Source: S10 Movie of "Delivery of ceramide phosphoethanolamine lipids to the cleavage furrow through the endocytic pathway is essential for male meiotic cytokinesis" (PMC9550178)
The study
The authors examine ceramide phosphoethanolamine (CPE), a sphingolipid made by the enzyme CPES, in the Drosophila testis, and test what it does in male meiotic cytokinesis, using cpes mutants and mutants given CPES back.

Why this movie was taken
It is one of three matching films (control, cpes mutant, CPES re-expression). This is the re-expression genotype: cpes mutant background with UAS-CPES driven by tubulin-Gal4. An intact cyst of spermatocytes, released from the testis into culture medium, is filmed at meiosis I. Green: tGPH, the GFP-tagged PH domain of Step, which binds PI(3,4,5)P3 at the plasma membrane. Red/orange: Feo-mCherry, a central spindle microtubule marker, which is nuclear in interphase. Single panel, a 3D view of a spinning disk confocal stack (methods: about 80 slices, 0.5 µm each), with other cells around the cyst. Frames are about 2 min apart; the printed clock runs from 0 to about 66 min. The scale bar label is small and appears to read 10 µm.

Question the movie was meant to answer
Where is the PI(3,4,5)P3 reporter during meiosis I in these cells, and how do the cell membrane and the central spindle behave over time?

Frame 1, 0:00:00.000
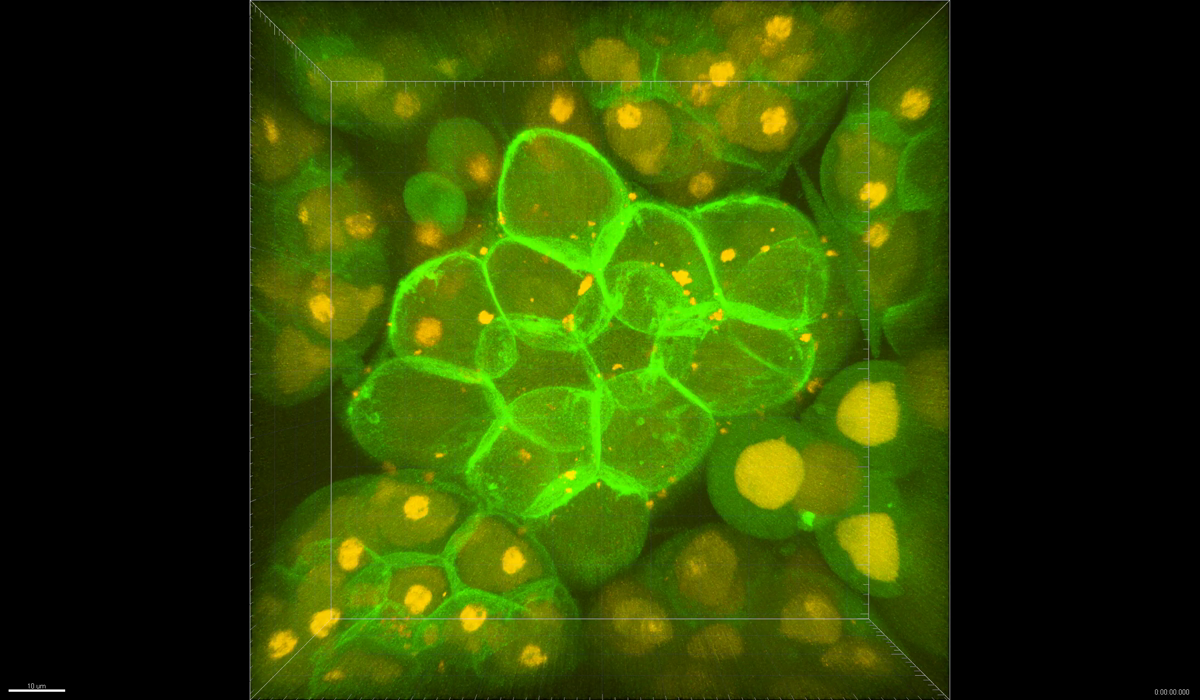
The system is a cyst of primary spermatocytes, sister germ cells that arise from one founder and enter meiosis nearly in step. In fly spermatocytes generally, meiosis I separates homologous chromosomes, then antiparallel microtubules bundle into a central spindle that, with astral microtubules, directs an actomyosin ring to furrow the cell. Cytokinesis stops short of full separation, leaving daughters joined by ring canals. The membrane must deform and grow throughout, and its phosphoinositides help recruit the machinery. This experiment asks whether restoring CPES to the mutant supports an ordered PI(3,4,5)P3 distribution and complete furrows; the film alone cannot show rescue without its companions.

The central cyst appears to have entered meiosis I but not anaphase. Its large, rounded cells carry tGPH strongly along their outlines and contacts, so PI(3,4,5)P3 is already abundant at the plasma membrane before any furrow; the thickest bands are partly two apposed membranes seen face-on. Feo is mostly diffuse in these cells, with no central spindle bands, whereas many surrounding cells keep it in the nucleus, as in interphase. That difference suggests nuclear envelope breakdown here. The small Feo-positive clumps among the cells do not resemble midzones and are of uncertain origin, possibly aggregates.

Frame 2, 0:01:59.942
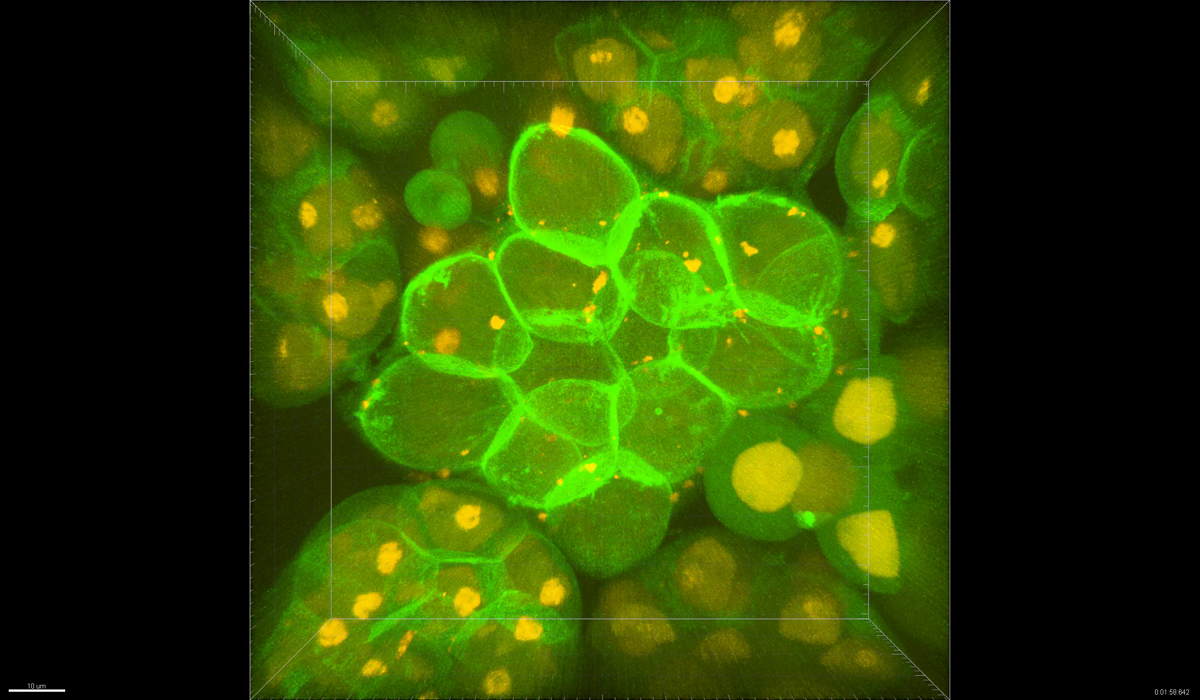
The cyst is still before anaphase: no cell has elongated or begun to furrow, and Feo has not gathered into a central spindle band in any of them. The spermatocytes keep tGPH around their whole outlines, with no enrichment at an equator, so PI(3,4,5)P3 remains a general plasma membrane lipid at this stage. The cyst drifts and tilts slightly as a unit, which turns some contacts more face-on. Their broader tGPH bands therefore probably reflect viewing angle rather than new lipid synthesis.

The Feo-positive clumps travel with the cells and mostly keep their places near the contacts, which fits persistent aggregates better than newly forming midzones. One larger, rounded Feo-positive body also moves with the cyst; it could be the nucleus of a somatic cyst cell, the kind that normally encloses the germ cells, though no marker here confirms that. Neighbouring interphase cells keep Feo in their nuclei.

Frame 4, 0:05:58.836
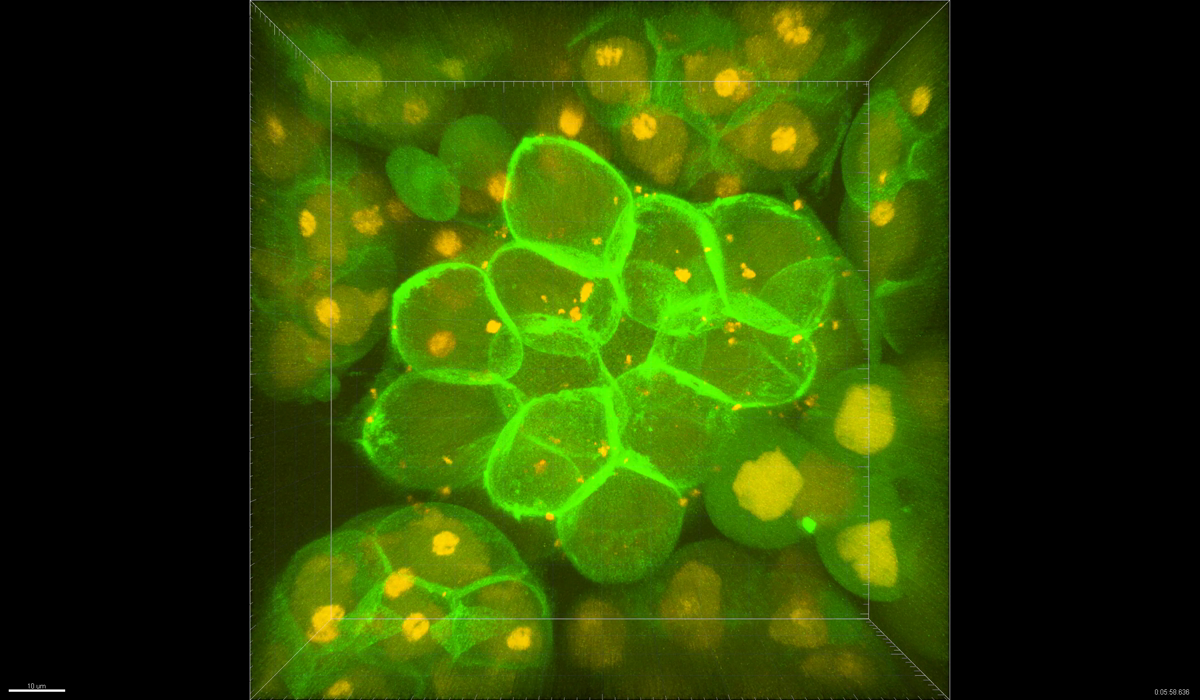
The spermatocytes remain before anaphase. Over these four minutes none elongates or furrows, and Feo forms no midzone band. They are probably still attaching and aligning homologous chromosomes, although no chromosome or spindle marker shows this. Fly spermatocytes usually spend tens of minutes in this phase, so the wait alone suggests no defect.

The cells keep tGPH around their whole perimeter, so PI(3,4,5)P3 stays cortical without marking a future cleavage site. One spermatocyte at the cyst's lower side now shows a tGPH line across it, but this continues an earlier boundary between overlapping cells and carries no Feo band, so it is probably not a furrow. A neighbour's ruffled outer patch flattens into a smoother edge, through membrane rearrangement or slight rotation, while another cell keeps its tGPH-rich tuft at its free end, perhaps folded surplus membrane. The Feo-positive clumps shift slightly, which still favours aggregates.

Outside the cyst, the large rounded cells at the lower right change first in their nuclei: smooth, Feo-filled nuclei become lobed while staying as bright as before. The nuclear envelope is probably buckling as these cells approach meiosis, with its contents still retained.

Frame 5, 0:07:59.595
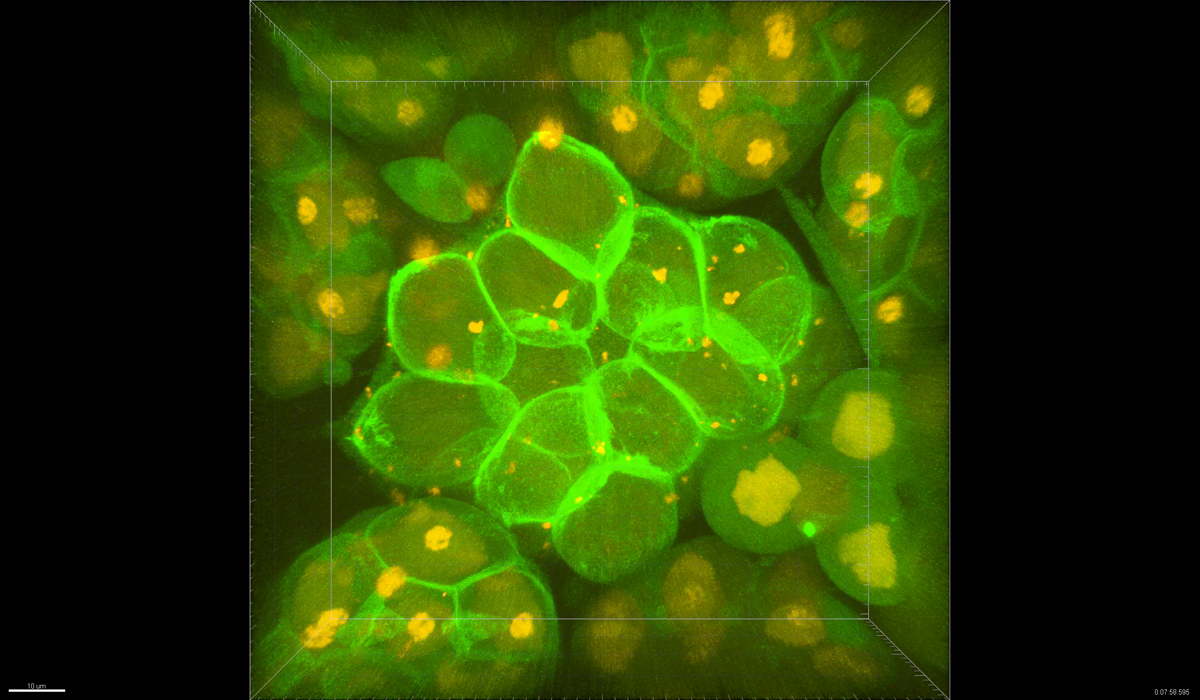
The spermatocytes are still before anaphase: none has elongated along a spindle axis or begun a furrow, and Feo forms no midzone band. The cyst turns and packs more tightly, its right-hand cells moving inward by several micrometres while the left-hand cells shift less. As it does, the uppermost cell takes a more angular, tapered outline. Without a midzone or paired indentations, this is probably pressure or a change in viewing angle rather than cleavage.

The cells still carry tGPH around their whole perimeters, so PI(3,4,5)P3 remains general to the plasma membrane. A faint tGPH line across the right-hand lower cell has gone, as expected of a transient fold or overlapping boundary rather than a committed furrow. The Feo-positive clumps keep their identities as they travel with the cells. A rounded Feo-positive body now overlaps the uppermost cell's tip; it may be a somatic cyst cell nucleus, but it is not a central spindle.

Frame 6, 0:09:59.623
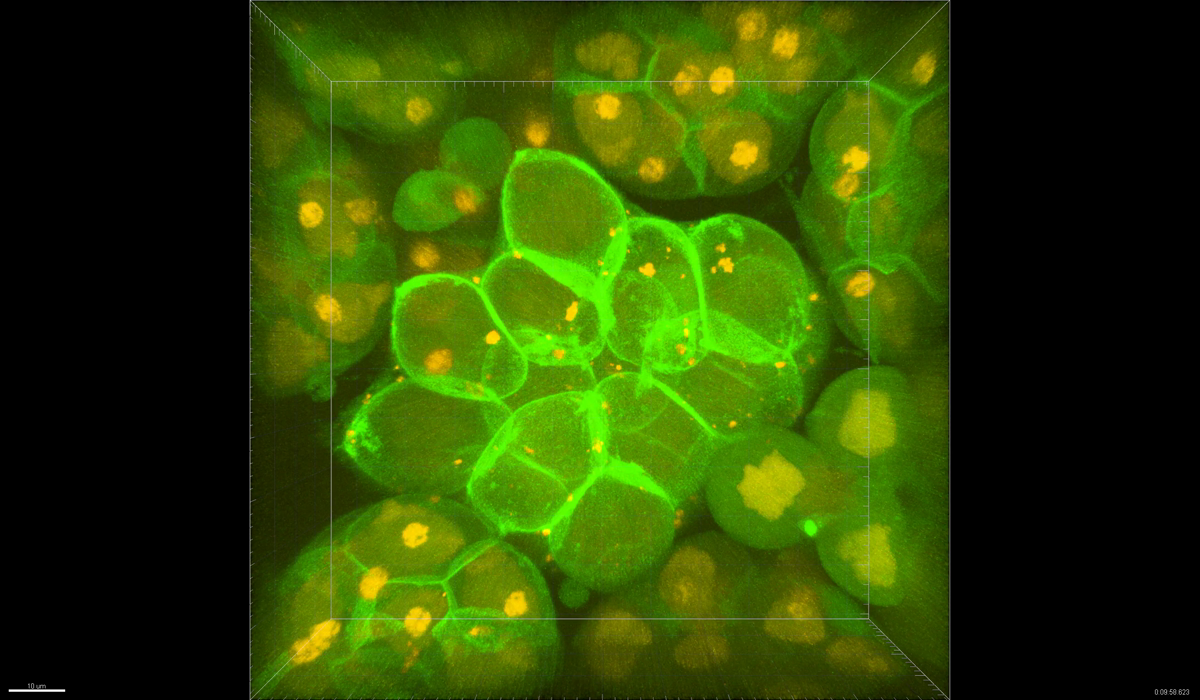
The spermatocytes are still before anaphase at ten minutes: none has elongated or developed paired indentations, and Feo remains diffuse apart from the clumps, with no midzone band. The cells keep tGPH around their whole perimeters, so PI(3,4,5)P3 still does not mark a division plane.

The cyst continues to rearrange, with its right-hand cells spreading and overlapping differently. Faint, straight tGPH lines now cross two lower right-hand cells, and the line across the lower left-hand cell looks straighter. Without Feo bands or matching indentations, these are probably folds or edges of overlapping contacts; a similar line has already come and gone.

The rounded Feo-positive body at the uppermost cell's tip now lies clear of that cell. This shows it was outside the spermatocyte and only overlapped it in projection, which fits a nucleus of a neighbouring, possibly somatic, cell. The clumps shift and regroup without aligning at an equator, so aggregates remain the likelier reading.

In the large rounded neighbours at the lower right, the lobed nuclei now begin to lose Feo, as expected if their envelopes are becoming permeable. These cells are probably entering meiosis behind the cyst.

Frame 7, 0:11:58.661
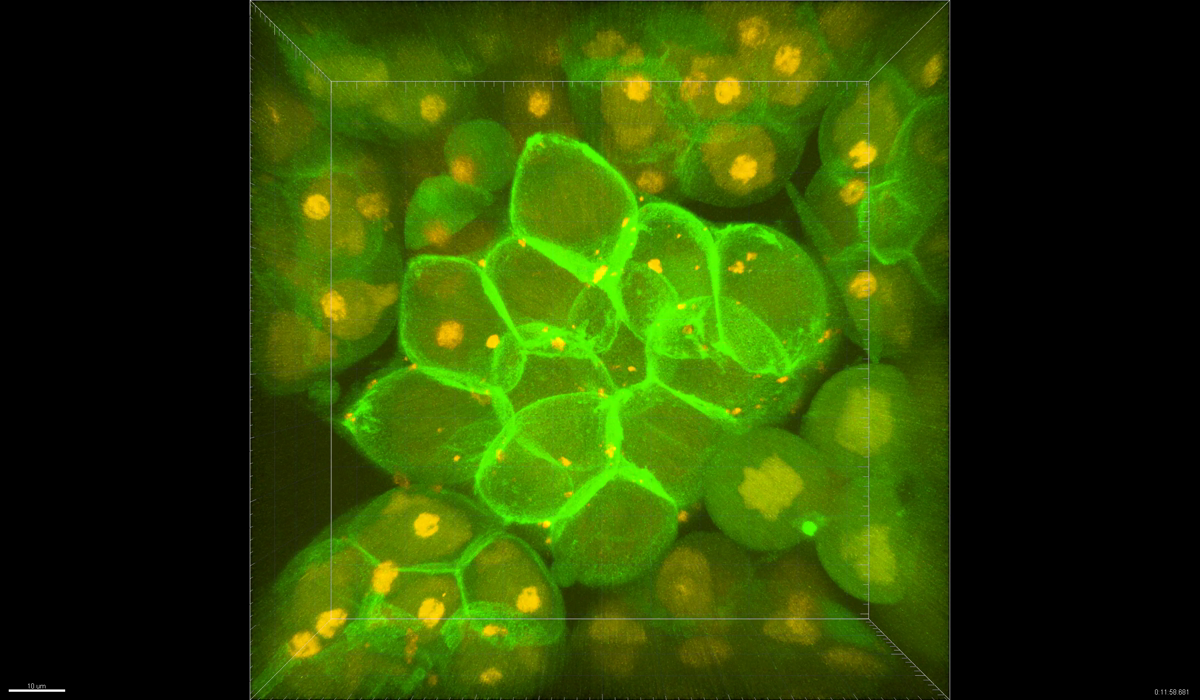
The spermatocytes remain before anaphase at twelve minutes: none elongates or forms paired indentations, and Feo builds no midzone band. The cells keep tGPH around their whole perimeters, so PI(3,4,5)P3 stays a general cortical lipid with no equatorial preference.

The packing of the cyst changes. The left-hand cell becomes more angular, and the right-hand cells' contacts shift and overlap differently. Surrounding cells also move relative to one another, with separate Feo-positive nuclei sliding across the two small rounded cells beside the cyst, so tilt of the preparation probably explains much of this apparent reshaping. The straight tGPH lines across the two lower right-hand cells have faded or disappeared, supporting the view that they were folds or overlapping edges. The lower left-hand cell keeps its line, still without a Feo band. One Feo-positive clump moves from within the upper middle cell's outline to a tGPH-rich junction, away from any equator, which again favours an aggregate over a midzone.

The clearest physiological change is outside the cyst. The lobed nuclei of the large rounded neighbours have lost roughly 40% of their excess Feo in four minutes. Loss this fast, with a collapsing nuclear outline, fits envelope permeabilisation at meiotic entry better than slow fading of the reporter.

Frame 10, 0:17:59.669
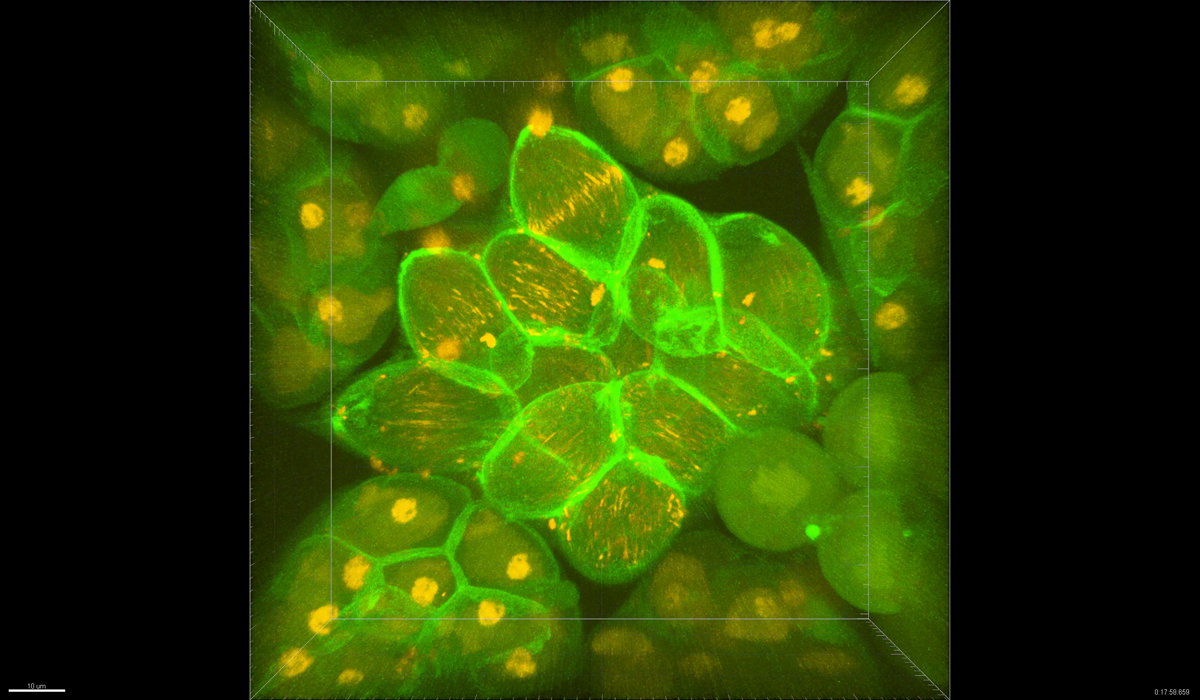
The cyst has entered anaphase I. From about 14 minutes most spermatocytes load Feo onto arrays of roughly parallel microtubule bundles, first as faint long streaks, then as shorter, brighter ones. Feo is the fly PRC1 relative, which crosslinks antiparallel microtubules; in other cells, falling Cdk1 activity at anaphase lets such proteins bind, so the same switch probably acts here. The uppermost cell is furthest along: its streaks now line up as a band across the cell, an early central spindle perpendicular to its spindle axis. The right-hand cells show only faint streaks, so the sisters are nearly but not perfectly synchronous. The bottom cell's scattered bundles may be a spindle seen obliquely.

No cell has furrowed, and tGPH still surrounds every perimeter without equatorial enrichment. Midzone assembly therefore precedes visible membrane change. The older clumps persist separately from the bundles, supporting aggregates.

The large rounded neighbours outside the cyst have now released nearly all their nuclear Feo without forming streaks, probably through nuclear envelope opening. In fly spermatocytes that opening is only partial, with the lateral envelope persisting through the division (PMC5957430), which may be why a pale nuclear shape remains.

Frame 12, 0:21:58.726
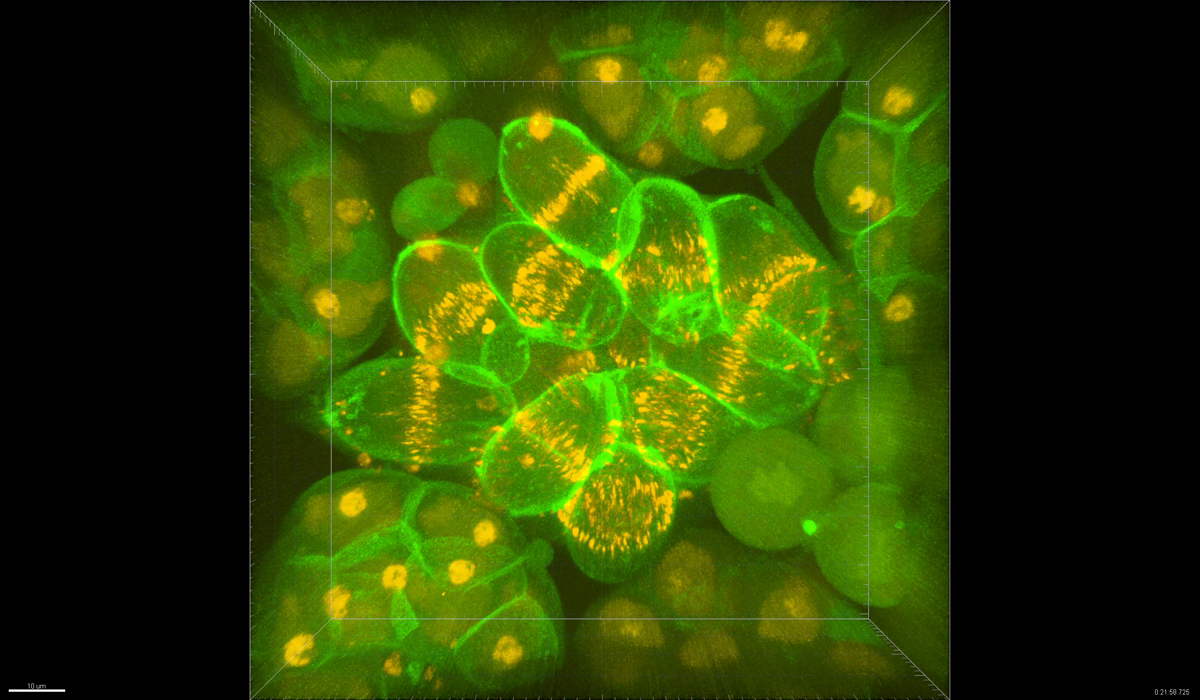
The spermatocytes now gather their antiparallel bundles into central spindles, the structures that mark where each cell will divide. Within four minutes, Feo's long, scattered streaks become shorter, brighter and aligned at mid-cell, probably as motors slide and focus the overlaps. The uppermost cell has the tightest band, the left-hand cell's band runs almost cortex to cortex across its long axis, and the right-hand cells catch up from faint streaks. In the bottom cell, Feo-positive bundles outline a ring near the cortex, probably a midzone tilted toward the viewer. In fly spermatocytes, peripheral bundles like these help signal to the cortex.

No cell shows convincing paired indentations, and tGPH is not enriched beside the bands, so PI(3,4,5)P3 remains broadly cortical as the division plane is set. The lower left cell's midzone now overlies its tGPH line, but the line came first and lacks indentations, so a fold or overlapping edge remains likelier than a furrow.

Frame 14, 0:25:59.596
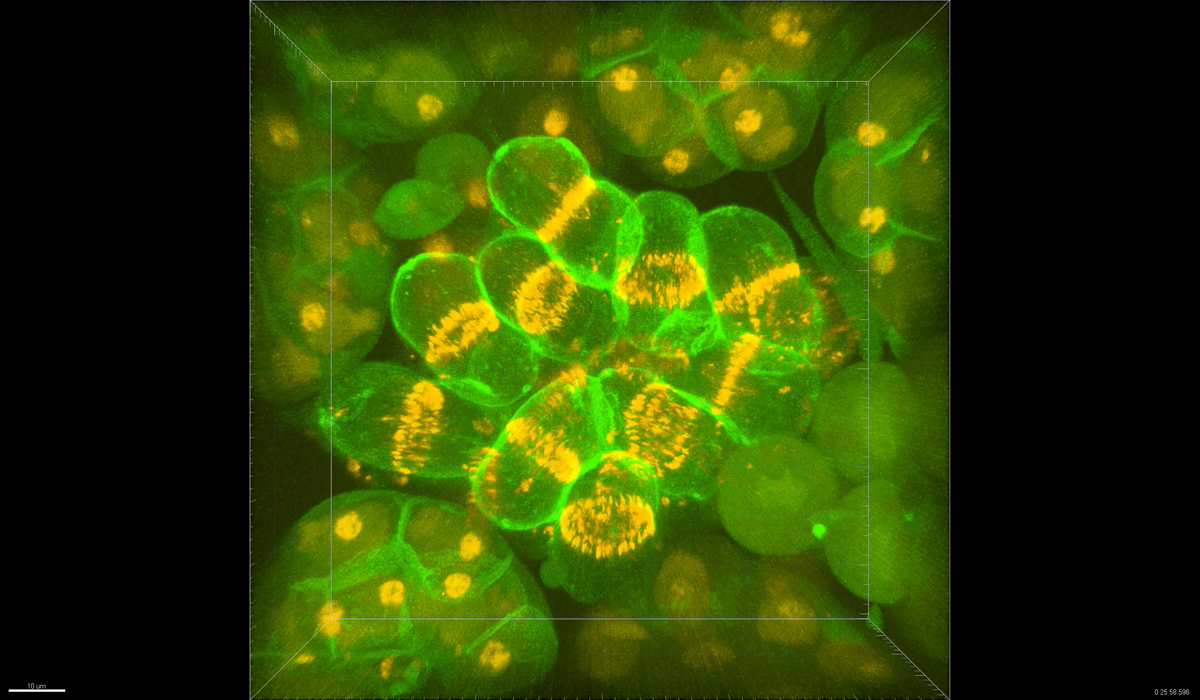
The uppermost spermatocyte has begun cytokinesis. Its outline, smooth four minutes ago, now pinches inward at both ends of its Feo band, giving two lobes. This is the first convincing furrow, and it forms in the cell whose central spindle was tightest, in line with midzone and peripheral microtubules activating RhoA and actomyosin contraction at the nearby cortex, as known in other fly spermatocytes.

tGPH follows the membrane into the indentations but is no brighter there than at the poles, so PI(3,4,5)P3 is retained in the furrow without obvious enrichment.

The sister cells continue compacting their midzones: Feo streaks merge into shorter, denser bands, and the tilted barrel in the bottom cell narrows. The left-hand cell lengthens on both sides of its band, probably through anaphase B, with only a hint of a waist. The lower left cell's tGPH line fades as its Feo band consolidates, supporting a fold or overlapping edge rather than a furrow.

